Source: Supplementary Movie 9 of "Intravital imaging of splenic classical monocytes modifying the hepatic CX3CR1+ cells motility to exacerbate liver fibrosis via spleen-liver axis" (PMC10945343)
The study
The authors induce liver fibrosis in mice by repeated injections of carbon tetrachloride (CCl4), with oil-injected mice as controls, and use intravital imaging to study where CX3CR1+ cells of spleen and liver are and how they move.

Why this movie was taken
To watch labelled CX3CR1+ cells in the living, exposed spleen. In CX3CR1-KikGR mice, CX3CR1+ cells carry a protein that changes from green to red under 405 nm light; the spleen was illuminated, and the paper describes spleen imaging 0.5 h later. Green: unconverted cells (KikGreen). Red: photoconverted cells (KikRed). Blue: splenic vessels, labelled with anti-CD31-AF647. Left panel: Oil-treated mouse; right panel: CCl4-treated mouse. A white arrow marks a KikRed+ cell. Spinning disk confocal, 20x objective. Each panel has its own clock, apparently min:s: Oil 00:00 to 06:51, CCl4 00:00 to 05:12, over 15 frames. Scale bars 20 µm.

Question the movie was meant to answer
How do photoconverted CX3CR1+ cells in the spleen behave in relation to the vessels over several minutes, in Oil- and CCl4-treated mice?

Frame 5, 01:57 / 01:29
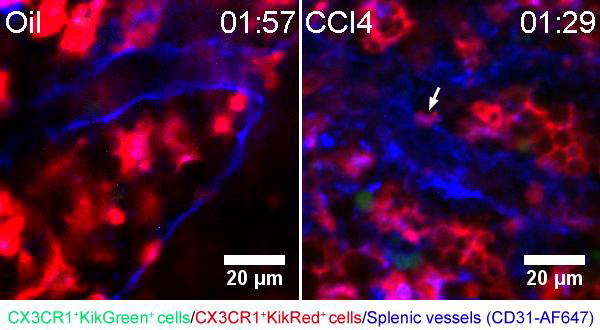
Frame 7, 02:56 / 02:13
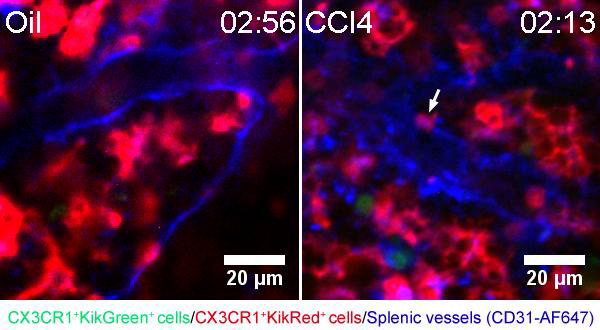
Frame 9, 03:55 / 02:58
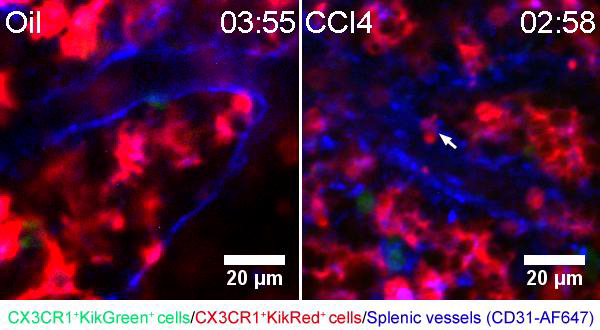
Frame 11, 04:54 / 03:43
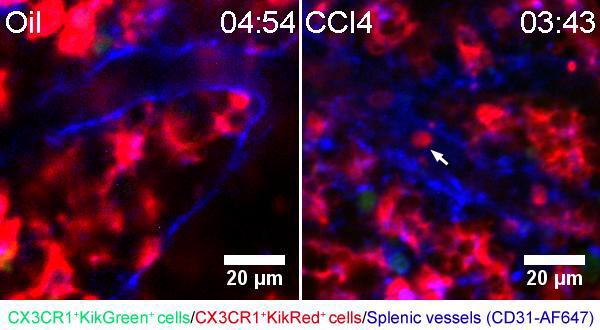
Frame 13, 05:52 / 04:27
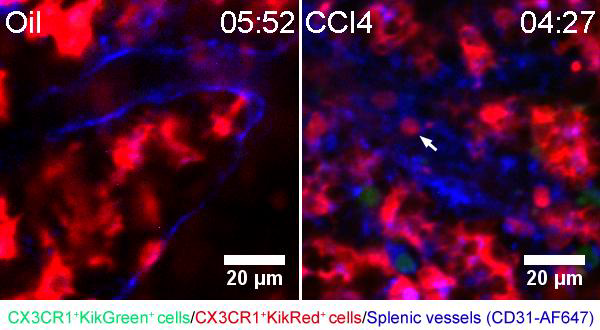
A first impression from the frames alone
Two KikRed honeycombs enclosing packed unlabelled round spaces, one filling while the other persists. Seen: thin KikRed walls enclose round or polygonal dark spaces roughly 4-5 µm across. The upper patch is crispest in frames 4-7 and fills with signal from about frame 9. A second, less regular patch below the vessel keeps open, ring-bounded spaces through frame 15. Nothing comparable is obvious in the Oil field. Established: the spaces are of the order of a mouse erythrocyte or small lymphocyte, and splenic phagocytes hold and clear red cells and support erythroid clusters. Inference: CX3CR1+ cells may sheathe clusters of static unlabelled cells, perhaps retained red cells, erythroid precursors or lymphocytes, or one cell may be highly vacuolated. The spaces hold position for minutes, which argues against freely percolating red cells. The patches evolve differently, so a uniform focus shift may not explain everything, though the tissue could be tilted.

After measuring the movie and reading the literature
Lacy, hole-filled immune cells in mouse spleen
In the spleen of a mouse with an injured liver, two patches of labelled immune cells look lacy with dark round holes about the size of red blood cells, most likely because the cells contain or wrap something unlabelled; what fills the holes, and whether injury causes them, is untested.

What cannot be tested comes first: the movie has no nuclear, Ter119 or membrane label, no z-stack and one field per treatment. It cannot say what the spaces hold, whether one cell or several form the walls, or whether liver injury matters.

Splenic red pulp is full of phagocytes that hold and destroy blood cells. In the CCl4 panel, 2 of 2 named patches of photoconverted CX3CR1+ signal contain dark round spaces. The upper one is a regular lattice of four to six, visible from frame 1; the lower is irregular. Spaces are mostly 3-5 µm across. The upper pattern matches itself at 0.82-0.96 through frame 11, against a maximum of 0.34 elsewhere, so the spaces are not freely flowing red cells. This stability is not special: tiles across the same field have a median of 0.77. Five of eleven followed spaces could be traced without a jump to the end.

The contrast of 'filling' with 'persisting' is weaker. One upper space loses contrast (0.53 to 0.30), another hardly changes (0.36 to 0.31) and a neighbour stays dark. Unrelated objects brighten about three-fold or more, while a left patch dims. This favours drift or tilt through focus, but a tilt plane explains only a quarter of the regional change (R2 = 0.24, p = 0.021 with overlapping tiles), so real filling late in the movie remains possible.

On Oil versus CCl4 the tests disagree. A first hole count did no better than scrambled images. A second, counting enclosed holes, found none in 12 of 12 Oil tests of this movie and some in 11 of 12 CCl4 tests; in Movie S8 CCl4 exceeded Oil in 9 of 9 comparisons, yet objects with two or more holes were equally rare. The frames are not independent, cell shape and brightness differ, and each arm is one mouse. A difference is therefore possible, not shown. Holed objects also rise during Movie S8 in both panels, which leaves light or imaging damage open, as there is no unilluminated spleen.

The plainest explanation is a vacuolated or cell-laden phagocyte, or a tight group; the upper patch is about 14 x 17 µm. The paper does not describe it, and Figure 6I shows the field smoothed. Live-imaged vacuolated splenic macrophages are already reported (PMC9755845), as are macrophages holding red cells (PMC4778860). What remains new is the lattice form in CX3CR1+ cells and its stability over minutes in one field. Ter119, nuclear and membrane labels in z-stacks, scored blind in Oil and CCl4 spleens with and without 405 nm light, would settle it.

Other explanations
1. Several CX3CR1+ processes wrapping living neighbours such as erythroid cells, retained red cells or lymphocytes (about 25 per cent). For: static spaces of suitable size. Against: no central cell resolved; no label. 
2. Vacuolation from 405 nm light, surgery or imaging (about 12 per cent). For: exposed, illuminated organ; holed objects in Movie S8 increase over 20 min in both panels (CCl4 15 to 24, Oil 11 to 12 at the lowest threshold; 10 to 26 and 0 to 7 at the middle one), though red brightness and focus also change. Against: lattice present in frame 1 of Movie S9; viability unchanged by flow cytometry. No unilluminated movie. 
3. Noise or compression (about 2 per cent). Against: pattern correlation above the null maximum in all 15 frames. 
4. For the late blur only: real filling or collapse of spaces (about 25 per cent). For: up1 contrast falls and tilt explains little variance. Against: up3 is nearly flat, up4 stays dark, unrelated objects brighten alike. 
5. Injury raises holed cells (open, about 20 per cent). For: CCl4 above Oil in 9 of 9 Movie S8 comparisons and 11 of 12 in S9. Against: one field per arm, different cell shape and brightness, multi-hole objects not different, first count null.

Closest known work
Nearest: PMC9755845 (opened in passages): intravital confocal of mouse spleen; macrophages 'frequently presented vacuole inside cytoplasm'. Same: organ, live imaging, holes in phagocytes. Left as new: the CX3CR1 reporter, a several-chamber lattice, and its stability for minutes, in one field. 
PMC4778860 (opened in passages): splenic macrophages with engulfed red cells in leishmaniasis, fixed histology. Differs: infection, giant cells. 
PMC4450059 (opened in passages): intravital splenic dendritic cells phagocytosing infected red cells. Differs: malaria, CD11c cells, labelled targets. 
PMC11605246 (opened in passages): states that splenic macrophages phagocytose blood cells in hypersplenism. Differs: patients, no live imaging. 
PMC7907436 (abstract only): erythroblastic island macrophages; a lead only.

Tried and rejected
Local-minimum hole counts: CCl4 14-21 versus Oil 4-14 per frame, but a calibrated version gave fewer holes than most phase-randomised images in Movie S9 and equal numbers in S8; the detector does not discriminate. Its null result is not evidence of equality, and the later topological count, which does find holed objects in the CCl4 field, favours CCl4; my first draft's statement that the two do not differ is withdrawn. Topological counts depend on threshold. Single-space tracking failed for several spaces, so persistence rests on patch correlation, which is not exceptional for the field. A purely uniform focus shift is disfavoured because regions change in opposite directions; simple tilt explains only R2 = 0.24. The CD31 fall (65 to 46) may be bleaching. Frame differences show no repeated frames.

